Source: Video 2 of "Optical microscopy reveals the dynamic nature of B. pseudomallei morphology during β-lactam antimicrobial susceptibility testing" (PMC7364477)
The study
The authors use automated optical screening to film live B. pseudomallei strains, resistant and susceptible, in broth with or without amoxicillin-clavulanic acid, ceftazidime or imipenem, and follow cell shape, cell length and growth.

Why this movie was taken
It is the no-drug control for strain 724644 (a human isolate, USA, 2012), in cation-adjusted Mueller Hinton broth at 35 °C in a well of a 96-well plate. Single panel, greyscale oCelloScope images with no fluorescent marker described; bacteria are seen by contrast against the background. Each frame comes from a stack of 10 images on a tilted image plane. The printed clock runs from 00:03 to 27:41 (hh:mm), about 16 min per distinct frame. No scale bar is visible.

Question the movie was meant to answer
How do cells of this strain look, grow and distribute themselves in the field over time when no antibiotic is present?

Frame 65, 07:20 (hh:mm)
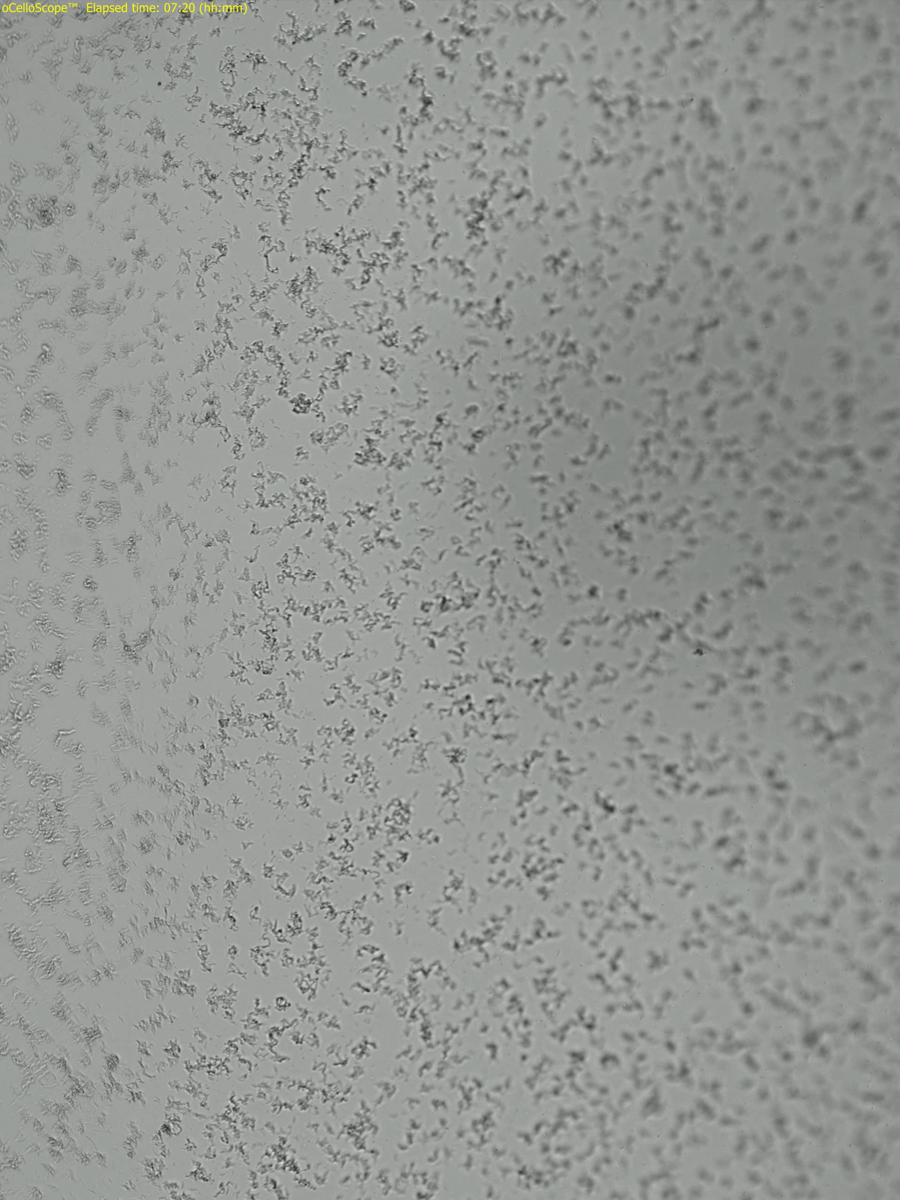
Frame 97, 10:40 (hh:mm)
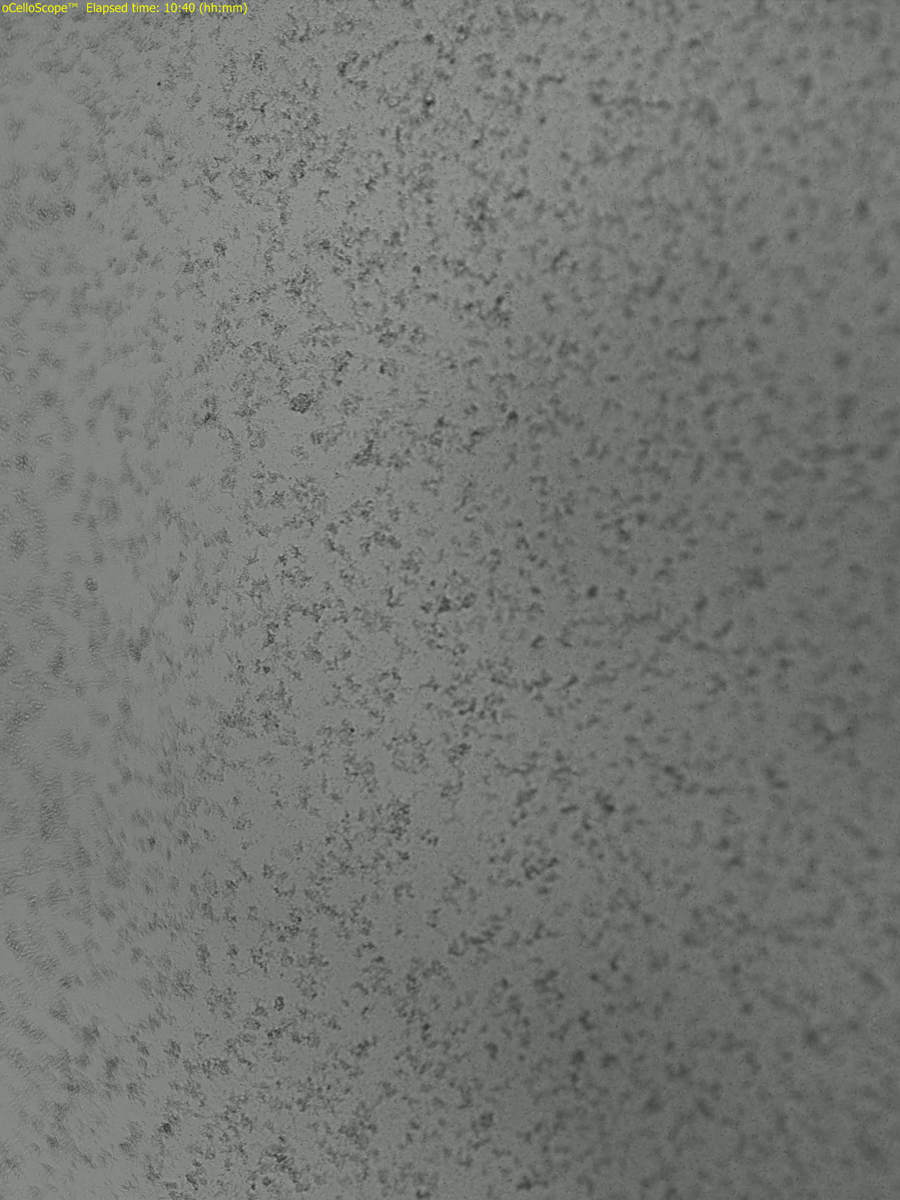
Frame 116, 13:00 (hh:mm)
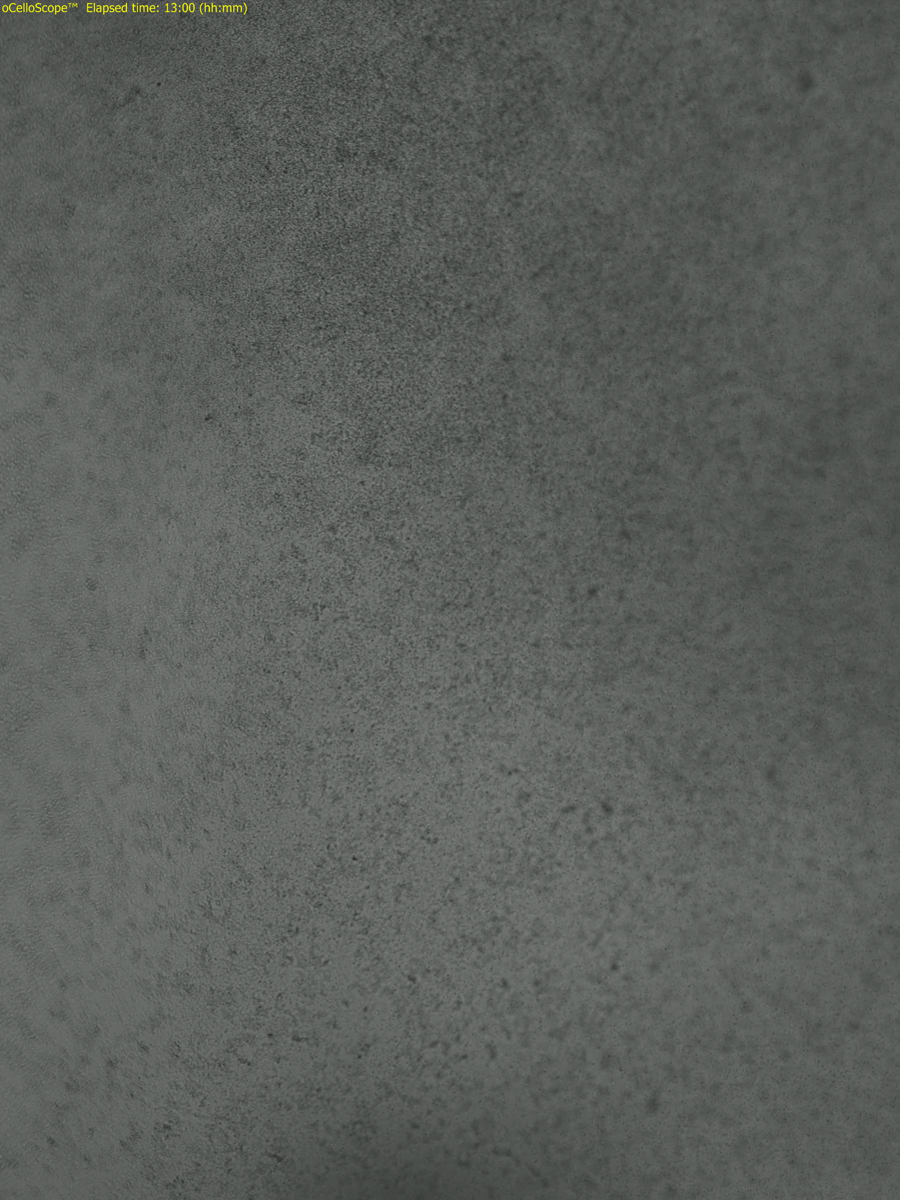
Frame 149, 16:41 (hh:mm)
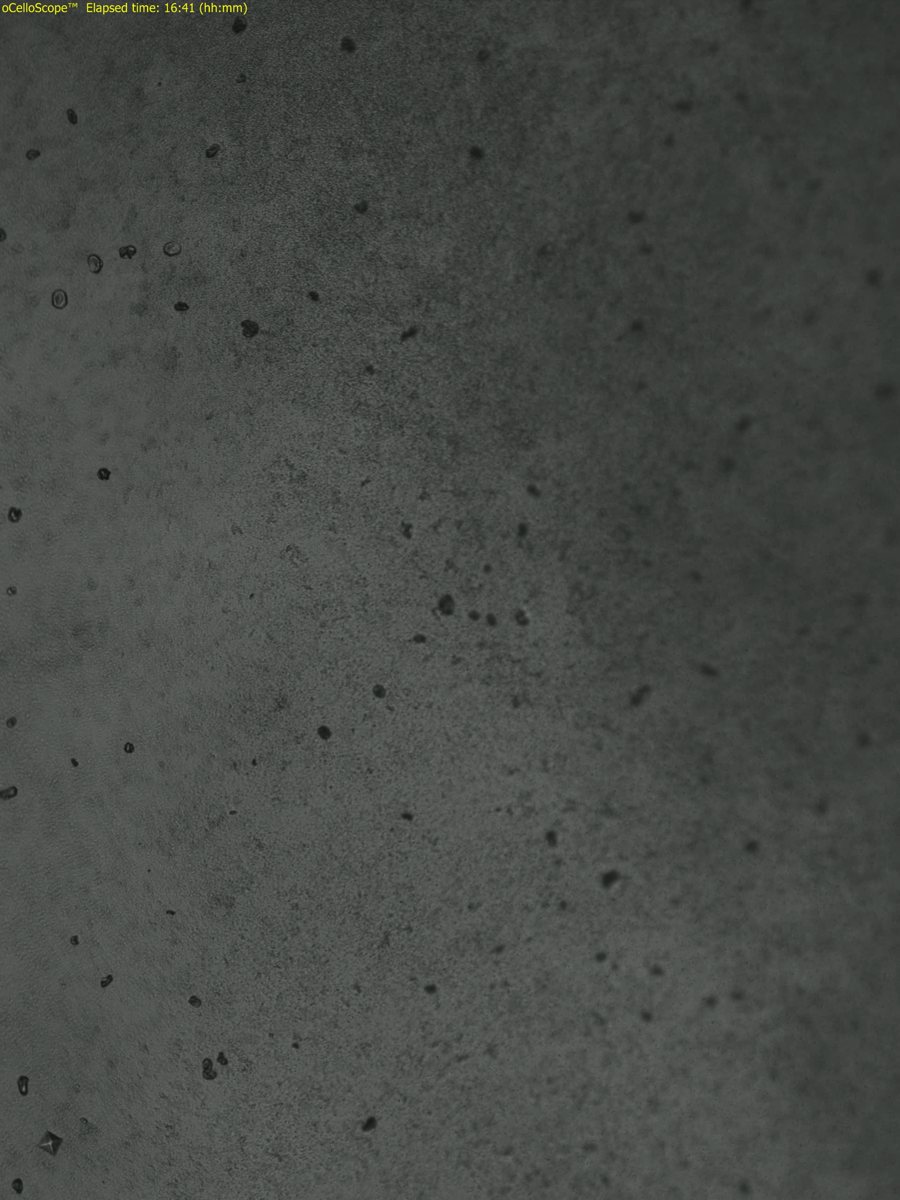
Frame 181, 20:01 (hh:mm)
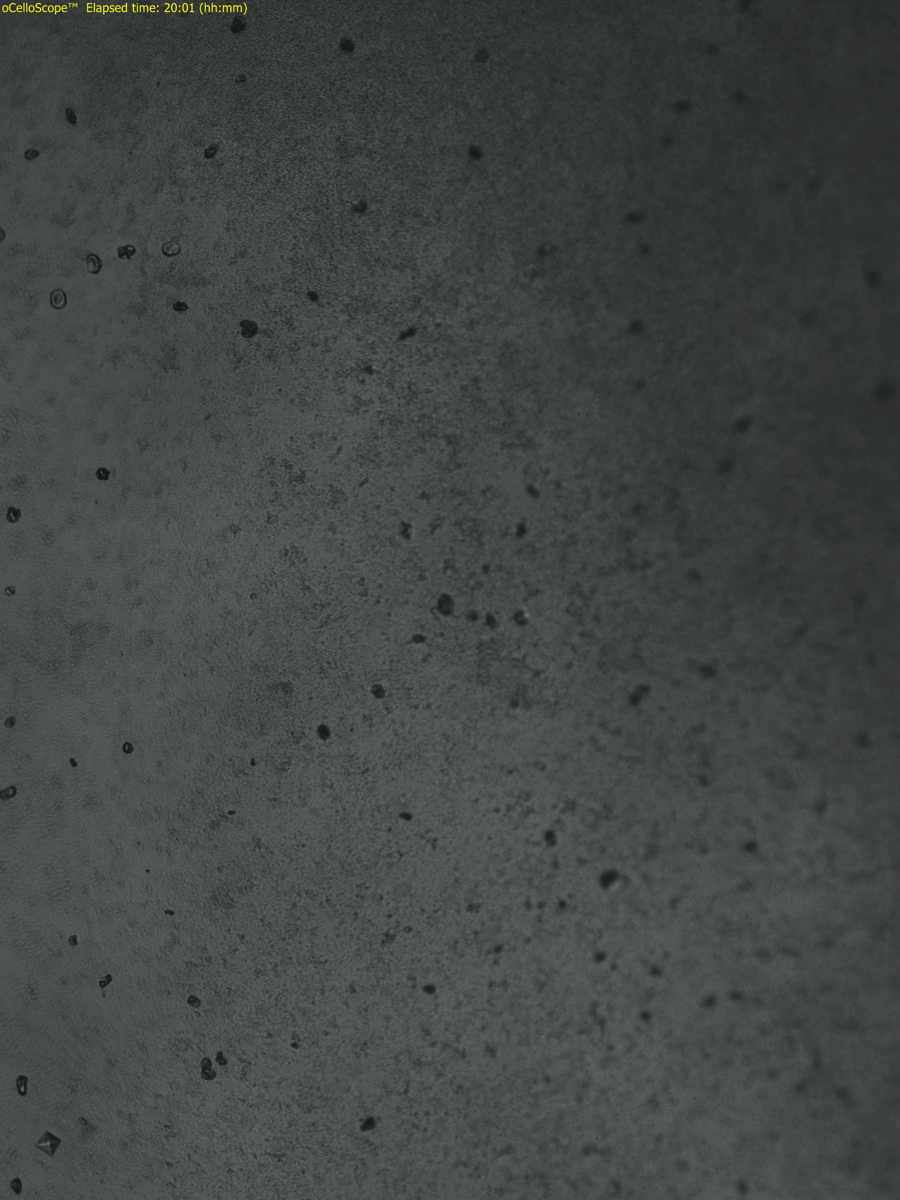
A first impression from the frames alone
Probable mineral crystals appear almost together, just as the drug-free culture stops darkening. Seen: compact dark bodies, much larger than the rods, are few at about 14:00, widespread by frame 135 and fixed in place afterwards. In the close-up, one site goes from a faint speck in frame 128 to a large dark body in frame 135. One lower-left body is faceted. Established: Burkholderia species can secrete oxalate under quorum-sensing control, and growth on amino acids releases ammonia and raises pH. Inference: the culture crosses a saturation threshold near entry to stationary phase and precipitates a calcium or magnesium salt, which would make crystal onset an optical marker of a shift in secretion or pH. The background mentions no mineral, and such bodies could be miscounted as swollen cells in automated morphology screening.

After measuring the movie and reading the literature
Crystals appear as a bacterial culture stops darkening
In a drug-free culture of the melioidosis bacterium, 62 of 64 tracked crystal-like bodies form within about two hours as the culture stops darkening, and the one clear pyramid-shaped crystal later shrinks as if dissolving.

What cannot be tested comes first: no movie gives a spectrum, pH, oxalate level, sterile well or equally dense well of another strain. Mineral and cause are therefore inference.

What is seen is solid. In the drug-free culture of B. pseudomallei 724644, the detector finds no compact dark bodies at frames 117-126 and 48 at frame 138; three thresholds give the same onset. Of 64 tracked bodies, 62 appear between about 14:20 and 16:20 and grow in place, as the well stops darkening. One of the 64 is a sharp square pyramid that grows from a speck in about an hour. Others are ovals with a central depression, notched ovals and prisms; many are too blurred to read. Real cell clumps look fibrous.

It repeats in 1 of 5 other movies, the only other one to become dense: same strain, low amoxicillin-clavulanate, 26 of 27 bodies starting as darkening ends. Thin wells at the same clock times lack it, so time alone is not enough.

One further event was not in the first reading. From about 22:40 the pyramid loses a third of its area and its corners blunt, while the population median does not change. This is one crystal. At the strictest threshold the loss is only 10%, and two smaller bodies also score lower, so I do not claim that only this shape dissolves.

The first reader tied onset to stationary phase. The paper's own growth value for this strain levels off near 6 h, about 8 h earlier. That surface-area measure appears to saturate while the film keeps darkening, so I keep only the coincidence with the end of darkening.

The salt is most likely calcium oxalate (55-60%): a square pyramid beside depressed ovals is its usual dihydrate and monohydrate picture (established knowledge), and oxalate release at stationary phase is documented in B. glumae, with the enzyme in B. mallei. The broth is TES-buffered, which weakens a purely ammonia-driven pH route, but phosphate salts remain the main rival.

The paper's text, four figures and two supplementary PDFs do not mention crystals, and searches found none in B. pseudomallei broth. Relatives make the chemistry foreseeable: a new case of a known kind. It is useful as a warning for automated object counts in late cultures and as a possible visible sign of a chemical shift. Raman on the pyramid and an oval, with sterile and spent broth controls, would decide it.

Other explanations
1. Struvite or another magnesium/calcium phosphate from ammonia and rising pH: about 25%. For: amino-acid broth. Against: struvite is usually prismatic or coffin-lid shaped; TES buffer; late dissolution needs a pH fall.
2. Calcium carbonate, or an organic or buffer-derived crystal: 10-15%. Not excluded by shape alone.
3. Cell clumps or swollen cells: about 5% for the population, near 0 for the pyramid. True clumps are fibrous.
4. Evaporation or medium ageing without growth: under 5%. Absent in thin wells at the same or later times, but no sterile well was filmed.
5. Drug precipitate: does not explain the main movie if it is the no-drug well, as file order suggests.
6. Focus or darkening artefact: rejected for onset by three thresholds and growth in place, and for the pyramid by unchanged neighbours.
For the shrinkage alone: oxalate consumption or local pH change is as open as conversion of dihydrate to monohydrate.

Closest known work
Nearest opened: PMC10576180 (passages read): B. glumae secretes oxalic acid through obcAB at stationary phase under quorum sensing. Same: genus, stage. Differs: species, medium, no crystals in the passages read. PMC5028181 (opened, passages): oxalate enzyme Obc1 of B. mallei, a close relative; purified enzyme, no culture crystals. Search openings only, not opened: PMC8546246 (B. glumae ammonia and oxalate), PMC12057605 and PMC5543119 (calcium oxalate hydrate shapes, including bipyramidal dihydrate, outside bacterial culture). Left as new: timed appearance of crystals in B. pseudomallei broth wells, 2 of 6 movies, and late shrinkage of one. No retrieved paper reports crystals in B. pseudomallei broth. Calcium oxalate crystals in B. glumae culture are recalled from memory and were not found: a lead only.

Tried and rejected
Detector on frames 60-100: counts cell clumps, so not used there. Spatial clustering: none. General late shrinkage: rejected (median ratio about 1.0). Shrinkage exclusive to the pyramid: not established, since two smaller bodies also score lower. The very low ratios in a check (0.25-0.69) were viewed: these bodies are still present, and the values are threshold or edge failures. Physical size: no scale bar; the paper's scan area (405 x 1408 um) does not match the frame's shape, and a rod-length comparison is crude, so none is claimed. Second clear pyramid among the 20 largest bodies of either movie: none. Mineral identity from pixels: not possible.

